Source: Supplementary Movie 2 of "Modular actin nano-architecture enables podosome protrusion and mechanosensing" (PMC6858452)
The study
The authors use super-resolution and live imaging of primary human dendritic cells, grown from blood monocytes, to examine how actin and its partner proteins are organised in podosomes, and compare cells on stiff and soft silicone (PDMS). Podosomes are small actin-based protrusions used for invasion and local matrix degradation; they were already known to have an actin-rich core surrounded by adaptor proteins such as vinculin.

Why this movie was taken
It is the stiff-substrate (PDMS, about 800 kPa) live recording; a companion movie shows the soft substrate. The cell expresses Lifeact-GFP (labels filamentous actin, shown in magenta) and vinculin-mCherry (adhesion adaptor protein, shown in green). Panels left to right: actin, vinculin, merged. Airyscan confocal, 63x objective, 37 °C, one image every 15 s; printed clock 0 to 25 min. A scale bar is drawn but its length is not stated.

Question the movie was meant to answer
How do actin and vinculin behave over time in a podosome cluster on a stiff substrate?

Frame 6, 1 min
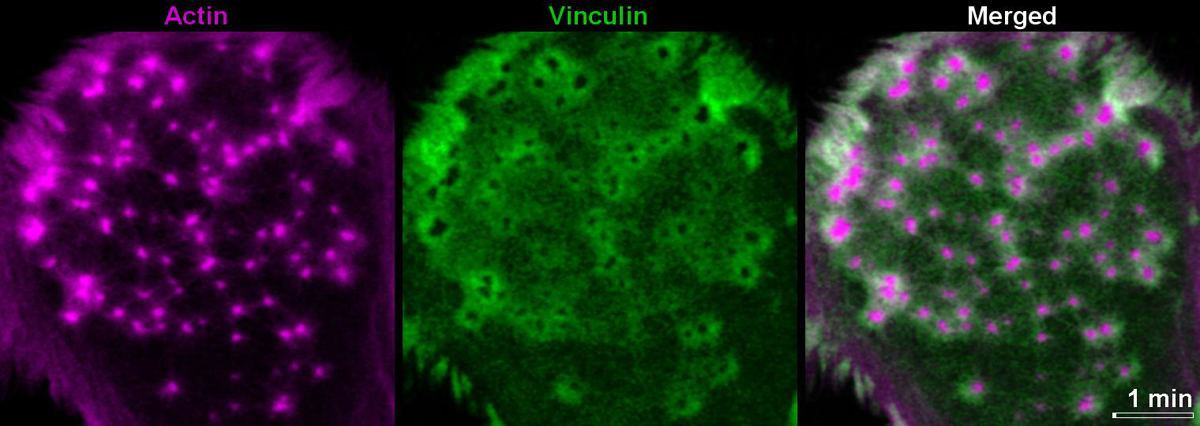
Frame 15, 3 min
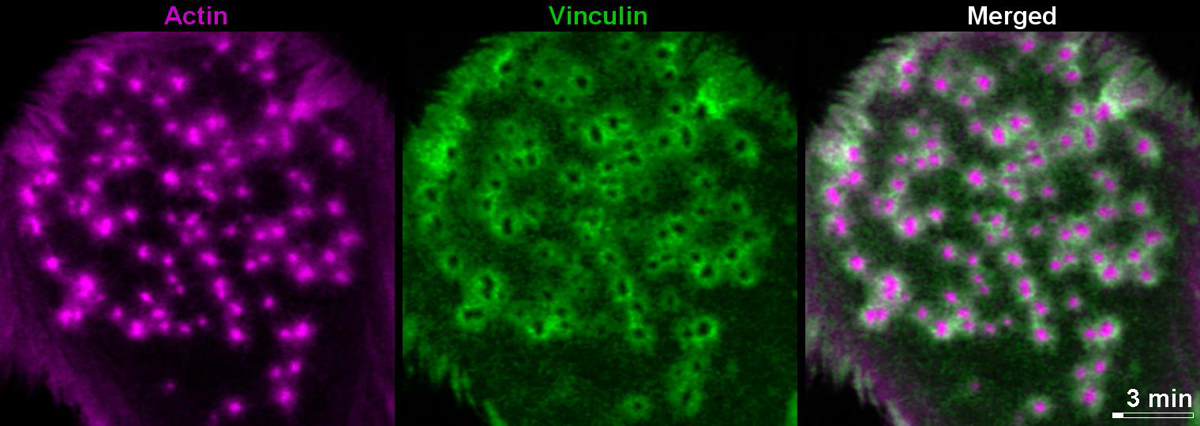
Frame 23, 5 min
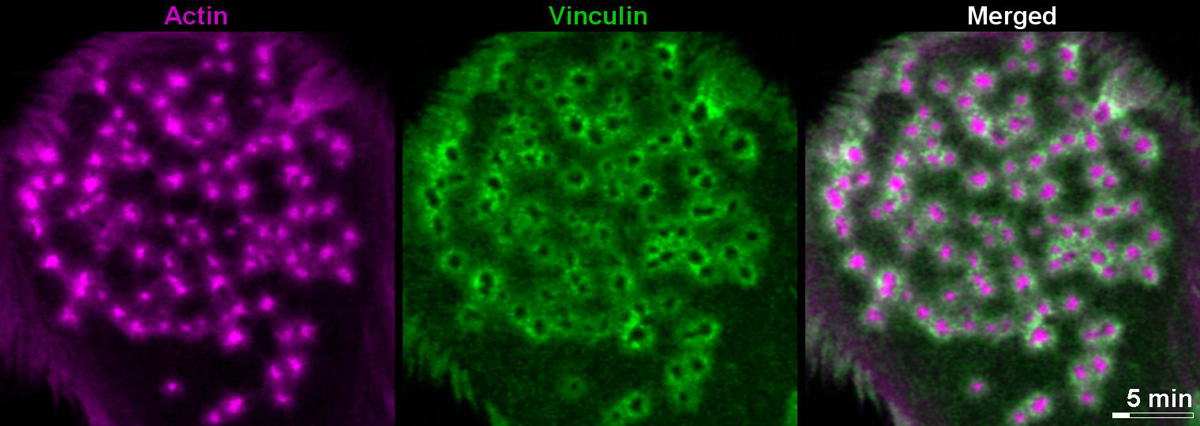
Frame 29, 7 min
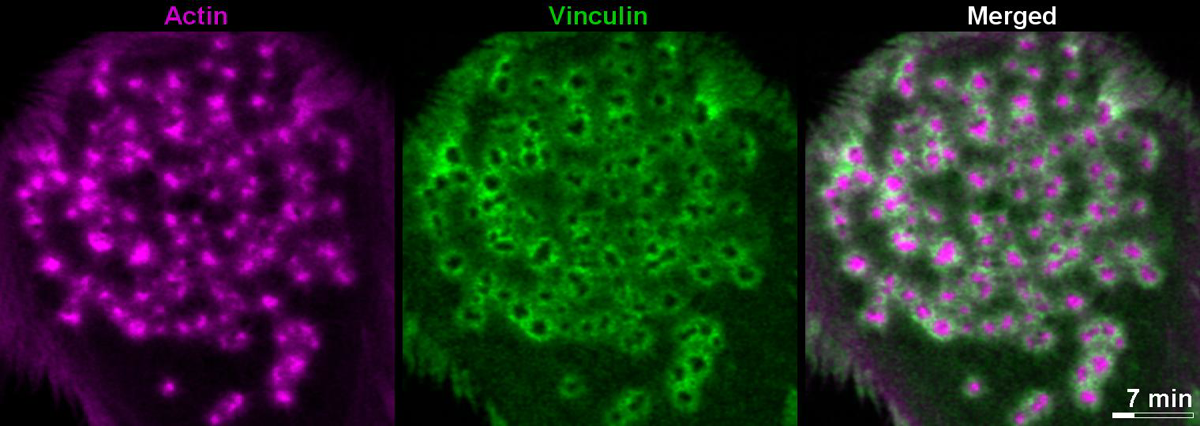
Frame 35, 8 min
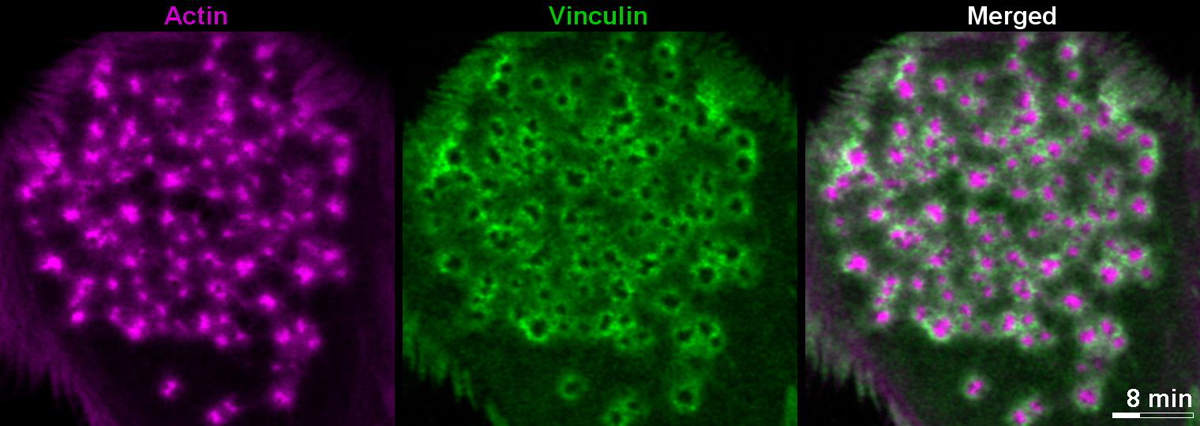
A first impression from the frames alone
One patch inside the cluster stays almost free of podosomes for nearly the whole recording. Frames: the wider gap opens around frames 37-42, but its upper-left lobe is already dark in the actin close-ups by about frames 6-12. It remains dark at nearly the same place to frame 100, while cores on every side assemble and disassemble and the rest of the gap is partly refilled. Vinculin there is mostly diffuse and dim. Inference: this may be a refractory site rather than a chance gap. Possible causes are locally lifted membrane, an organelle or the nucleus pressing from above, missing lipid or integrin cues, depleted ligand, or a substrate defect. Persistence through many rounds of neighbouring turnover makes random vacancy less likely, but this was judged by eye.

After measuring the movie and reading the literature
A podosome-free spot no larger than chance predicts
In one dendritic cell, a spot about 2 micrometres wide inside the podosome cluster got no clear podosome for 25 minutes, but a gap of that size is within what chance gives when podosomes last for minutes and tend to return to used sites, so the spot has not been shown to be special.

Podosomes in this dendritic cell come and go over minutes while the cluster stays put. The first reader noticed a small central spot that seemed never to host one and asked whether it is refractory.

What the movie cannot settle comes first. This is one patch in one cell. Nothing shows membrane height, nucleus, integrin or ligand. The randomisation test is weak at this scale: a planted forbidden disc of the same radius was detected in only 25% of runs, against 83% at 24 px and 100% at 30 px.

The spot itself is real. Over 100 frames, the largest circle inside the cluster with no detected core sits there, radius 19 px, with or without drift correction, and it is empty from frame 1. That is about 1 µm, by the scale bar of Supplementary Fig 10b (my estimate). Cores lie about 16 px from their nearest neighbour, so only one or two podosomes are missing. At permissive thresholds a few faint signals appear in it.

A special site is not needed to explain it. Keeping each core track's timing and motion but randomising its birthplace leaves a void this large in 9-25% of runs. Placing births at observed distances from living cores makes such voids usual (83-96%), though that model clusters somewhat too strongly. Of 28 wide voids in the first 20 frames, 1 stayed this large; the random model gives such a survivor in 9% of runs.

One departure from random placement is clear. New core tracks start within 5 px of formerly used sites in 28.5% of cases, against about 20% in models, and in 39% against 23-24% in the soft-substrate cell; no simulated run reached either. So 2 of 2 cells re-use sites. Some of this may be single podosomes dimming and re-brightening. Re-use is already reported: in mouse dendritic cells a long-lived beta2 integrin array hosts repeated cores, with about 17% of sites seeing a return. That re-use spared this particular spot, and that integrins are the reason here, are inferences.

Against my reading: actin in the patch is lower than in matched gaps throughout, and vinculin is lower in the last third; shuffling blocks of frames makes the void look rare, though that test destroys ordinary persistence.

The soft-substrate cell also has a void of this size, compatible with chance (P = 0.18), and its place changes. The paper shows non-podosome areas only as 3-min flow controls.

Verdict: observation confirmed; special meaning not supported.

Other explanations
1. Local refractory patch (missing integrin, lipid or ligand, substrate defect): about 10%. For: largest interior void, no clear core in 25 min, lower actin, 1 survivor of 28 early voids. Against: within chance in every model that keeps tracks whole; vinculin not depleted until the last third. Detection power for a planted forbidden disc: 25% at 19 px, 83% at 24 px, 100% at 30 px. A much larger forbidden zone is unlikely; a one-podosome one is not excluded.
2. Organelle or nucleus above, or lifted membrane: about 5%. Against: vinculin stays above the level outside the cluster; the paper says clusters rarely lie under the nucleus. Untested: no height or nuclear channel.
3. Faint, short-lived cores missed, or an imaging artefact: about 5%. For: faint detections at low thresholds. Against: surrounding cores stay sharp, drift correction changes nothing.

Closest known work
Nearest: PMC4179490 (opened in passages), mouse dendritic cells. Beta2 integrins form a long-lived array hosting repeated core formation; about 17±3% of sites saw cores return to the same location, with more forming directly adjacent. Same: site re-use in a stable cluster. Differs: mouse, integrin labelled; no long-empty spot in the passages read. What is left as new here: only a count of re-use against random models in 2 human cells, and one vacancy compatible with chance.
PMC5062568 (opened in passages): correlated flows across clusters; no persistent vacancy in passages read.
PMC10202956 (opened in passages): waves about 3 µm, about 5 min; shorter than this vacancy.
PMC3609734 (opened): no match to search words.
PMC5765046 (abstract only): rosette fission in fibroblasts; a different structure.

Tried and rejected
Rotating or reflecting blocks of frames against each other makes the void look highly unusual (P = 0.01 for 2 blocks, 0 of 200 for 3 or more). Not used as evidence for a special patch, because it cuts continuous podosomes and destroys site memory everywhere; it does show that positions persist.
Purely random births do not fit the whole cluster: too little area is left unvisited (P = 0.037 main; 0 of 189 runs in Movie 3). So the random model's P for the void is probably too small.
Drift, repeated frames and fading rejected. Vinculin loss as a marker of the patch rejected for frames 1-70. Track fragmentation tested by looser linking, which weakened the special-patch case.

